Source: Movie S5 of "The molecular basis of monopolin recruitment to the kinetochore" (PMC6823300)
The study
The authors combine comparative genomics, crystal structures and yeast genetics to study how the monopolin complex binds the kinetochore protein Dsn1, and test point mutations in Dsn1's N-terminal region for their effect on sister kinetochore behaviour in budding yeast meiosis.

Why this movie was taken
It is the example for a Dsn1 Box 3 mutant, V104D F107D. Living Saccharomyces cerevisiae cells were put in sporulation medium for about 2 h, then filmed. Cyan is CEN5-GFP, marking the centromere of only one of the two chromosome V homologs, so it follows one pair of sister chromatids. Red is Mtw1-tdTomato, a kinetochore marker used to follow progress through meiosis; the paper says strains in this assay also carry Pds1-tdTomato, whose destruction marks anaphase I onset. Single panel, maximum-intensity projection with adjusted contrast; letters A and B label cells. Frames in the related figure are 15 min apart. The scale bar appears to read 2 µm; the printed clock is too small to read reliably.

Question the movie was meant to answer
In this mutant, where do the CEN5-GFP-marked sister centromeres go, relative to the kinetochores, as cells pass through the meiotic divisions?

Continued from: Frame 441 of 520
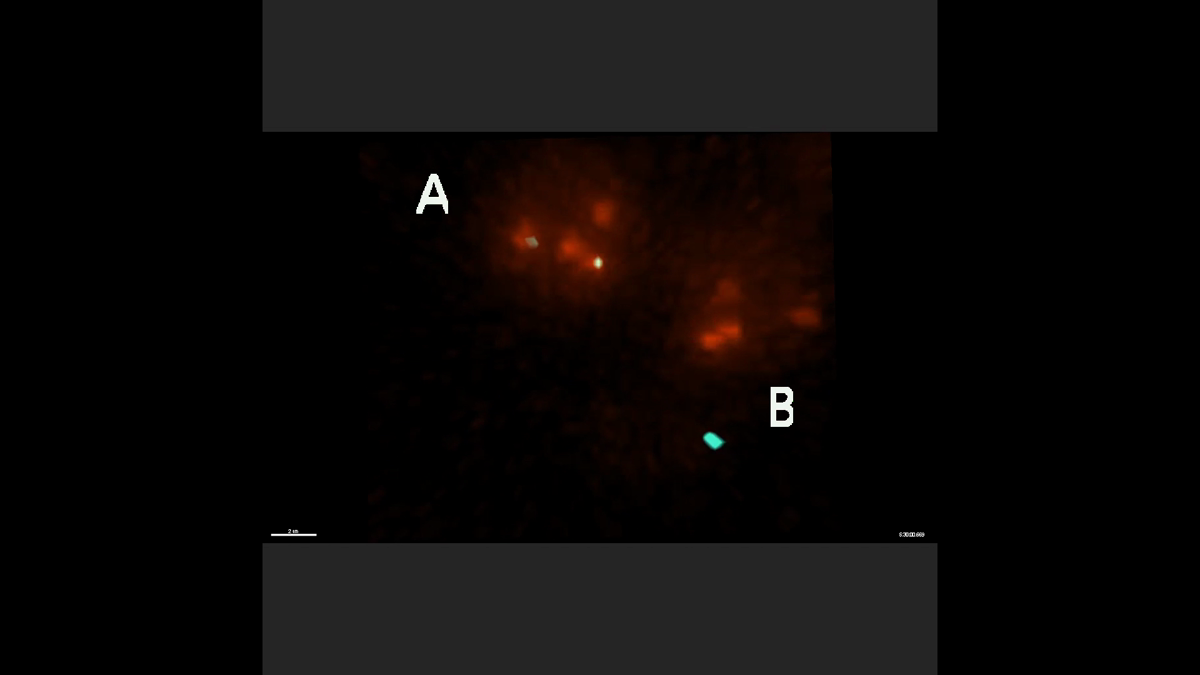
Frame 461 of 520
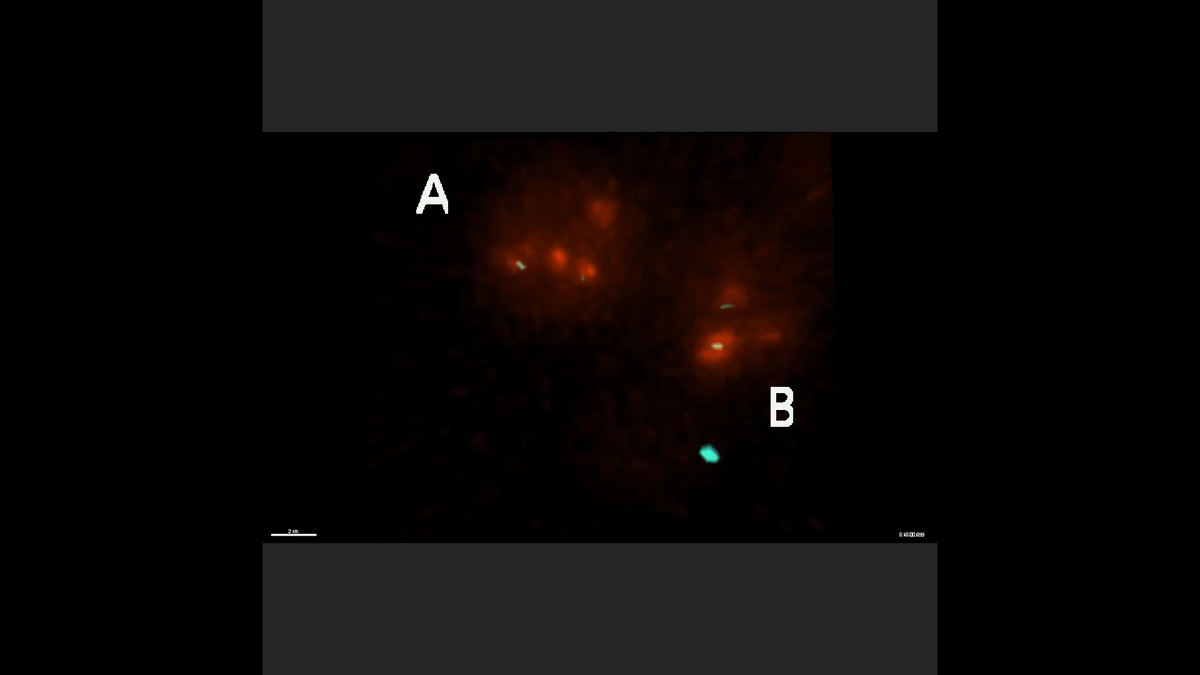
Cell B's tagged sisters are still in different kinetochore sets at 5 h 45 min, so their disappearance in the last note was a detection limit and not loss of the centromeres. Two CEN5-GFP foci are back, about 1.8 µm apart, a thin one beside the upper Mtw1 mass and a brighter one on the close pair. That pair has blurred into one elongated signal, so I cannot tell which member holds the sister; overlap in projection is likelier than two haploid nuclei rejoining. B's outlying mass has moved about 1.7 µm toward the others, well beyond the lower cell's 0.6 µm drift, so the nucleus probably shifted or the cell rolled.

Cell A keeps its sisters about 2.8 µm apart, though the focus on its close pair has faded to a sliver, continuing the alternating brightness. Its four-set layout is unchanged, and most of its movement is comparable to drift. Neither cell shows a further division.

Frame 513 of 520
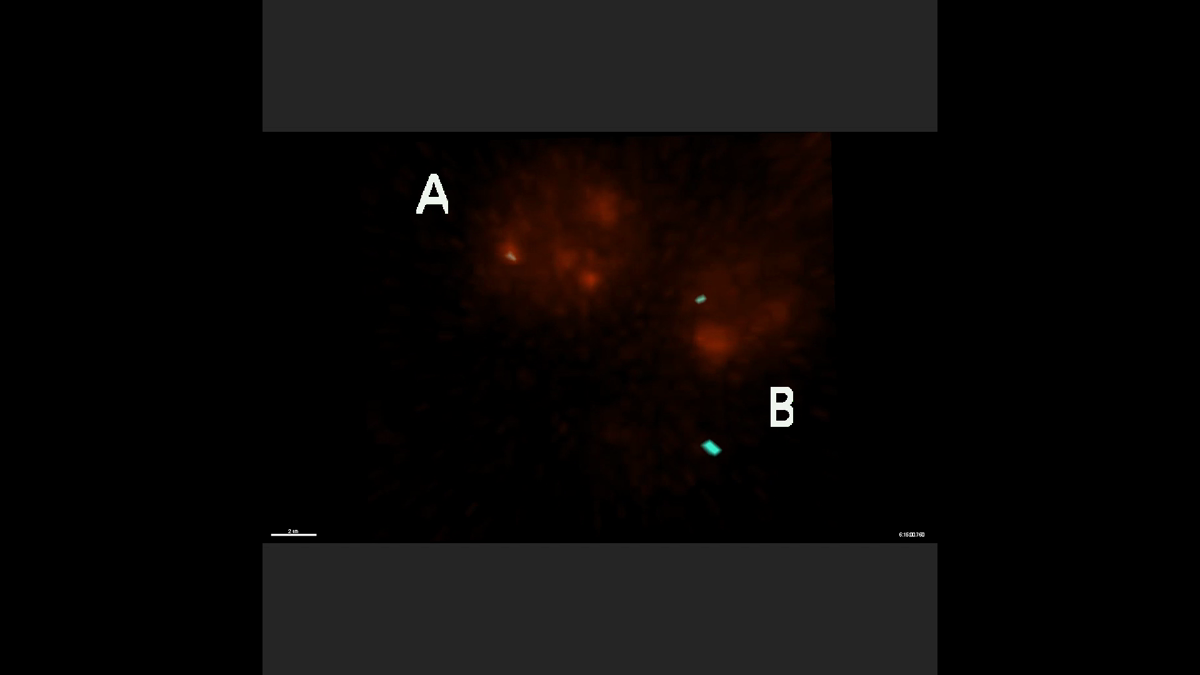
Both cells remain in their post-meiotic state through 6 h 15 min, with no further division and no sign that the tagged sisters have rejoined. One CEN5-GFP focus persists in each cell. The other, on the close kinetochore pair, was a bare trace at 6 h and is now undetectable. It has faded and returned before, so the centromere is probably still there, below the display threshold.

Mtw1 is dimmer and more diffuse. Cell B's pair, briefly two lobes at 6 h, is again one broad patch, and the mass beside its upper focus no longer resolves. Bleaching or defocus is likely, though kinetochores dispersing from their poles could contribute. That focus has moved over 1 µm, against about 0.3 µm for the lower cell's, so B's nucleus probably shifted.

Overall, the sisters appear to have parted at meiosis I, more clearly in A than in B, as expected if Box 3 helps monopolin fuse sister kinetochores. Two cells cannot show how often this happens. The lower cell never visibly split its single focus.

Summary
In normal meiosis I, monopolin bound to Dsn1 joins the two sister kinetochores so that they travel together while homologs separate. Until about 1 h 30 min, cells A and B each held one undivided, diffuse tdTomato patch with a CEN5-GFP focus that doubled or elongated only briefly, consistent with prophase I. At 1 h 45 min the kinetochores gathered in both cells, and by 2 h 30 min A's cluster was a short bar, probably on a meiosis I spindle. At 2 h 45 min each cluster split into two masses, each with a CEN5-GFP focus, while the nuclear haze dimmed as Pds1 destruction would predict. The masses then drew closer again, and four kinetochore sets emerged, clearly separated in A by 4 h and in B by 4 h 15 min. The sisters remained in different sets through 5 h 45 min, apart from dropouts in detection. By 6 h 15 min one focus per cell was undetectable and Mtw1 had dimmed. The lower cell showed one CEN5-GFP focus but never a clear Mtw1 signal or a division, so it cannot be staged.

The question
The movie answers this partly. In both cells, the tagged sisters appear to go to opposite kinetochore masses at meiosis I, instead of one mass, as expected if Dsn1 Box 3 helps monopolin join sister kinetochores. The authors' legend scores both cells this way. The key frame is 221 (2 h 45 min). Cell A is clear, with masses about 4 µm apart. Cell B is weaker: its masses were only about 1.6 µm apart, frame 241 shows a focus on just one of them, and the paired foci in frame 281 (3 h 30 min) could also be sisters split by meiosis II tension, which happens in wild type too [PMC6547162]. In other Dsn1 mutant cells of the same study that were scored as co-segregating, one mass carries all the CEN5-GFP at anaphase I. After meiosis II, frames 321 to 381 place the sisters in two of four sets, which normal meiosis would also produce. Two cells, sampled every 15 min, cannot give a frequency or prove that monopolin binding was lost.

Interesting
First, cell A's sisters were already about 3.7 µm apart when anaphase I was first seen. In earlier work, sisters that lose joint attachment but keep pericentromeric cohesin stay within 2 µm at anaphase I [PMC6547162], so A's cohesin may have stretched or been lost early. The separation is clear, its cause uncertain. Imaging Rec8 and shugoshin with CEN5-GFP every minute or two would test this.

Second, the kinetochore masses approached again after separating, from 4 to 1.5 µm in A and 3.2 to 1.5 µm in B, within about 15 min. Co-segregating cells in the study's other movies do the same, from about 4.5 to 3 µm, so meiosis I spindle disassembly probably explains most of it. Whether the closer approach here also reflects cohesin recoil is open, and tilt contributes. Labelled tubulin and Rec8 in many cells would separate these.

Third, both cells separated their kinetochores clearly at meiosis I and still made four sets. Cells whose Dsn1 lacks its monopolin-binding domain usually fail the first nuclear division, because protected cohesin resists the pull on bioriented sisters [PMC3701701]. Perhaps the point mutations disrupt only some chromosomes here, leaving enough homologs to separate. The four sets are fairly certain, their contents unknown. Tagging several chromosomes and sequencing the spores would test this.

